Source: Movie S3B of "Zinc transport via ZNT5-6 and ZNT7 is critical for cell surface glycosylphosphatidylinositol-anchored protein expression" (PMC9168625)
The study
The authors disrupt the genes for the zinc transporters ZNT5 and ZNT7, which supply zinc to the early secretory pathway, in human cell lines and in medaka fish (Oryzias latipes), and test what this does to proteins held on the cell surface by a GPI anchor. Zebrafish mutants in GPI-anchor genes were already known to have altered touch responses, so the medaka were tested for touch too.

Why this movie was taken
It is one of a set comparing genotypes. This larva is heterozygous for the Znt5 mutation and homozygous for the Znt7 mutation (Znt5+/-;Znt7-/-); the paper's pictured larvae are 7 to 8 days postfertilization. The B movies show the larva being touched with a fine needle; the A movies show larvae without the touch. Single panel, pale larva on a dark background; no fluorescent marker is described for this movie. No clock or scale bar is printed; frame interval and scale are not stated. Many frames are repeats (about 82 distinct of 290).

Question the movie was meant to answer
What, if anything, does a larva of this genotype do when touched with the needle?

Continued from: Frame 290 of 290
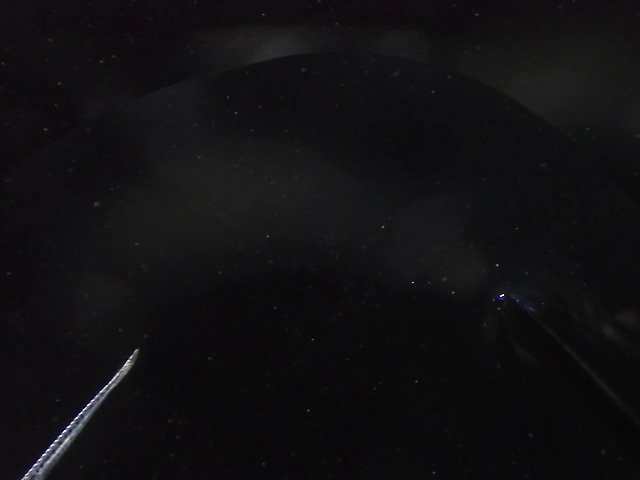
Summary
In fish larvae generally, sensory neurons in the tail skin excite spinal and hindbrain circuits, which drive axial muscle alternately on the two sides. Pectoral-fin circuits control fine position separately. The time scale is unknown, so times are frame numbers; many frames are repeats, so fast events are seen in only one or two distinct images.

From frames 1 to 38 the larva hovered on repeated fin strokes with a straight trunk. The needle overlapped its tail tip by about frame 70. By frame 78 the tail had been pushed slightly to the right, pivoting the straight body by under 1 degree, and by frame 83 the caudal fin was probably deflected, still without an escape. By frame 88 the larva threw itself into a fast S-shaped bend beside the needle. By frame 90 the bend had reversed, the head pointed almost 20 degrees right of its first heading, and the larva had moved about two-fifths of its body length. It slipped backward until about frame 103 and straightened by about frame 118. It turned slowly to its right with its fins active until about frame 153. A second axial burst came by frame 155 without visible contact. The visible tail was nearly straight by frame 163 and almost motionless to frame 290.

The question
This Znt5+/-;Znt7-/- larva responded to the needle at its tail with a fast body bend and a short forward escape. Frames 83 to 90 show this, against the quiet-trunk baseline of frames 1 to 38.

The movie answers the question well for one trial. The small push on the tail makes contact likely, though skin contact itself is not resolved, and the later untouched burst means coincidence cannot be fully excluded. In the companion touch movies, the wild-type and Znt5+/-;Znt7+/- larvae also burst away from the needle, while the Znt5-/-;Znt7+/- larva was repeatedly nudged at the tail and never swam off. Touch-evoked escape can therefore probably occur without intact Znt7 when one normal Znt5 allele remains. With one larva per movie and no time scale, threshold, latency and strength cannot be compared, and head touch was not tested.

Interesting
First, the larva did not escape when the needle first overlapped and nudged its tail (frames 70 to 83). This could mean gentle contact, or a raised touch threshold. The Znt5+/-;Znt7+/- larva also let the needle lie against its tail for several images before escaping, so the delay is not peculiar to this genotype. I am confident of the absence of an escape bend, not of its cause. Calibrated filaments and high-speed video across genotypes would measure threshold and latency.

Second, the escape began with opposite bends in the trunk and tail (frame 88), resembling the S-starts known from zebrafish. This could reflect separate control of body levels, but blur, drag or a tail tip held at the needle could mimic it, so I am moderately sure at best. High-speed tracking with muscle recordings or calcium imaging would test it.

Third, the larva burst forward again without visible contact (frame 155). It could be a spontaneous bout, lingering arousal, or a response to unseen vibration. The untouched movie of this genotype also shows sudden bursts, which favours a spontaneous bout. The burst is clear, its cause unknown. Comparing bout rates before touch, after touch and after sham needle movement would separate these.

